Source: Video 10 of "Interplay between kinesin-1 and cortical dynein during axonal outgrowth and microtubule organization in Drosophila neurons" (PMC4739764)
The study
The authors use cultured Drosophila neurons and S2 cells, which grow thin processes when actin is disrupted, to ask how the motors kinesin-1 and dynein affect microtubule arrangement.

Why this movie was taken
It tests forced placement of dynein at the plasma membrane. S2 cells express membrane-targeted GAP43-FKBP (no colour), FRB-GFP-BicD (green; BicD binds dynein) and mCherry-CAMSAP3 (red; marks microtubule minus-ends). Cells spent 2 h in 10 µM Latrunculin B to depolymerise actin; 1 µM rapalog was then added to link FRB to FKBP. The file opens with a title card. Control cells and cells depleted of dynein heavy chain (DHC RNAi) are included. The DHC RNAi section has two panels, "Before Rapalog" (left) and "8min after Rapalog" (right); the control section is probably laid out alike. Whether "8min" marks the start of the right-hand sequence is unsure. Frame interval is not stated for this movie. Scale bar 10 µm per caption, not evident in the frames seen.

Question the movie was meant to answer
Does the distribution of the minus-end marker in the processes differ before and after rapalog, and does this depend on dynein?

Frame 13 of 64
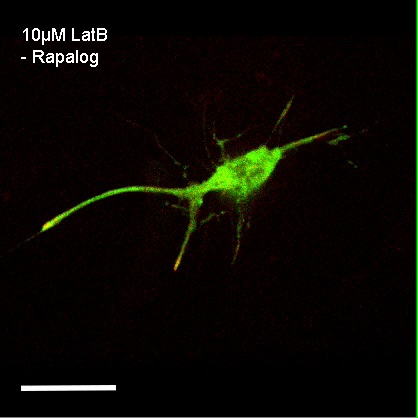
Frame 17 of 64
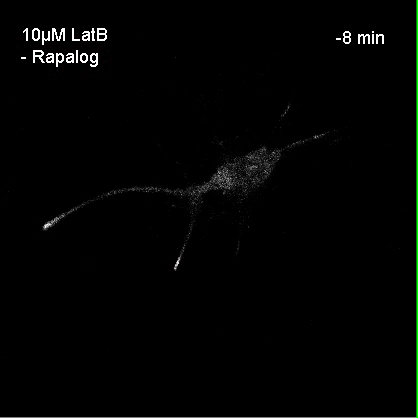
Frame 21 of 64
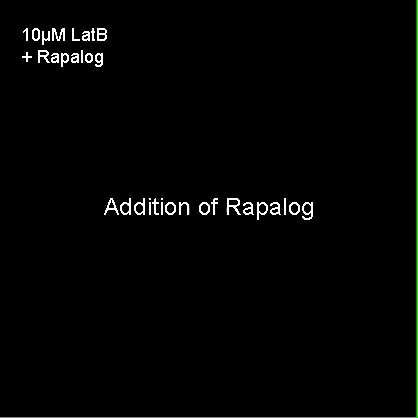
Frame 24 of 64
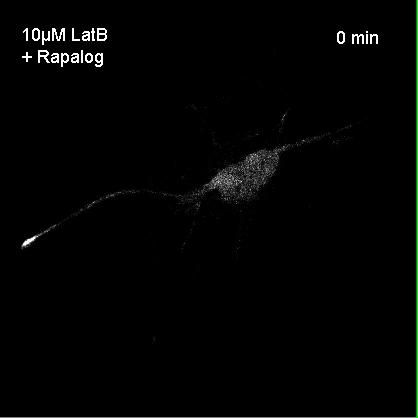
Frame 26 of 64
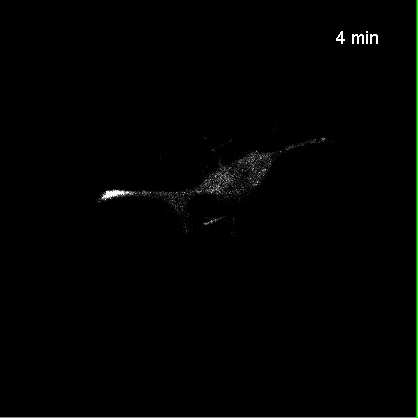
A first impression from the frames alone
BicD is co-enriched with minus-ends at the control's long tip, but not at the dynein-depleted cell's tips. Seen: in the control (frames 13-14) the tip of the long process is bright for both BicD and CAMSAP3. In the DHC RNAi merge (frame 55) the distal ends of the long and lower processes are dominated by CAMSAP3, with little BicD, before and after rapalog. Known: dynein carries BicD toward minus-ends. Inference: working dynein may already walk BicD out to minus-end-rich tips before any tethering, and depletion may abolish this. If so, the movie holds an internal readout of the knockdown, and the dynein-BicD supply at the tip is large before rapalog arrives. Swollen cytoplasm at the control tip, display scaling and different expression levels are alternatives. The control's shorter tip is also less BicD-rich.

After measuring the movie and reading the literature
Dynein adaptor at cell tips: one-cell contrast, unproven
In one normal cell, the tip of one thick process is rich in the dynein adaptor BicD while two of three tips in one dynein-depleted cell are not, but once process width is allowed for the two cells overlap, so the movie does not show that dynein causes the difference.

The claim needs a volume marker, BicD unable to bind dynein, and many cells. None exists in this file, so the cause is untested. What can be counted is one control and one dynein-depleted cell, three measured processes each.

The colour contrast is there. In the control, 1 of 3 processes, the long one, ends in a bright BicD tip (green 1.62 times its mid-shaft; green/red 1.28). In the depleted cell, 2 of 3 tips are dominated by the minus-end marker CAMSAP3 (green/red 0.31 and 0.49); the third has no CAMSAP3 cap.

Process thickness accounts for much of it. The control long tip is swollen (FWHM 5.5 px against about 4-4.5 in the shaft). Green divided by FWHM squared, relative to each process's own shaft, is 1.03, 1.16 and 0.63 in the control and 1.41, 0.62 and 0.63 after depletion: overlapping ranges. CAMSAP3 is more tip-enriched than BicD in the control long and short processes as well, since green/red falls toward both tips.

Several measurements go against this reading. Green and red rise together in the control long and short processes (r=0.95, 0.83) but not in the two depleted processes with red caps (r=-0.02, -0.45). Two of three depleted tips, but only one of three control tips, hold less BicD than width predicts, and division by plain FWHM leans the same way (1.33, 1.14, 0.43 against 1.02, 0.48, 0.59). Second-moment widths gave 1.68 and 1.81 for control tips, although also 2.90 for a depleted one. Thin processes are near the resolution limit.

The control's short process later shows a red, BicD-poor cap before rapalog (0.19 by profile, 0.41 by box), as does Figure 3H at 0 min. I first took this as a counterexample. It is weak: control green is clipped to black, and simulated clipping produces such values from brighter tips. The same fact shows that the colours of these panels cannot be trusted quantitatively.

The paper prints these cells in Figure 3H but measures only CAMSAP3 retraction, and calls dynein soluble before rapalog. Its Western blot shows knockdown for the population, not for this cell. No other movie carries BicD by caption; two were opened. The nearest paper opened, PMC5706958, tests motor pile-up at minus-ends for NuMA in mitosis; eight searches found no BicD equivalent in S2 processes. I give thickness about 60%, display and expression about 20%, and dynein pile-up about 15%. The contrast should not serve as a knockdown readout.

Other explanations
1) Dynein walks BicD to minus-end-rich tips and RNAi abolishes it, about 15%. For: the direction expected of the motor; the green-red correlations; two of three DHC tips at or below 0.63 after width correction. Against: control right process also 0.63, DHC long 1.41; BicD less tip-enriched than CAMSAP3 in the control; one cell per condition. Its decisive tests (volume marker, BicD without dynein-binding region, many cells) cannot be run here.
2) Display and expression alone, about 20%. For: control green clipped to 0, DHC not; clipping by 10-30 levels moves tip ratios several-fold; transient co-transfection. Against: DHC cell is not clipped, and its long tip lacks a green peak where red is strongest.
3) Red bleed-through into green at the control tip, under 5%: taking 0.3 x red as ceiling (from the DHC long tip) leaves control tip/mid near 1.5 (inference; gains differ between cells).

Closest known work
Nearest opened: PMC5706958 (passages), which tests motor 'walk and pile-up' against direct recognition at minus-ends with dynein inhibition and knockout. Same question; differs in NuMA, mitotic mammalian spindles, and its answer (NuMA arrives without dynein). PMC5686545 (passages): purified BicD2-N moves with processive minus-end-directed dynein and does not colocalise with plus-end-tracking dynein; same motor principle, in vitro. PMC2927779 (passages): BicD::mCherry is widely cytoplasmic in cultured Drosophila neurons; BicD dosage alters distal FMRP particles; no minus-end marker. PMC4739764 (source, opened): same images, no BicD tip analysis. Eight searches (titles and abstracts only) found no report of dynein-dependent FRB-GFP-BicD enrichment at S2 process tips. What would be new is only that enrichment, and it is not demonstrated here.

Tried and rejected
Frame 55 thumbnails as main evidence (replaced by full-size frame 38). Absolute green between cells (different clipping and scaling). Second-moment width normalisation (unstable, gives 2.90 for DHC long; replaced by FWHM bins). The control short process as a firm counterexample (downgraded after the clipping simulation). Bleed-through as main cause (too small). BicD over time (time-lapse shows CAMSAP3 only). Other movies (no BicD). My first report said ten searches; it was eight.

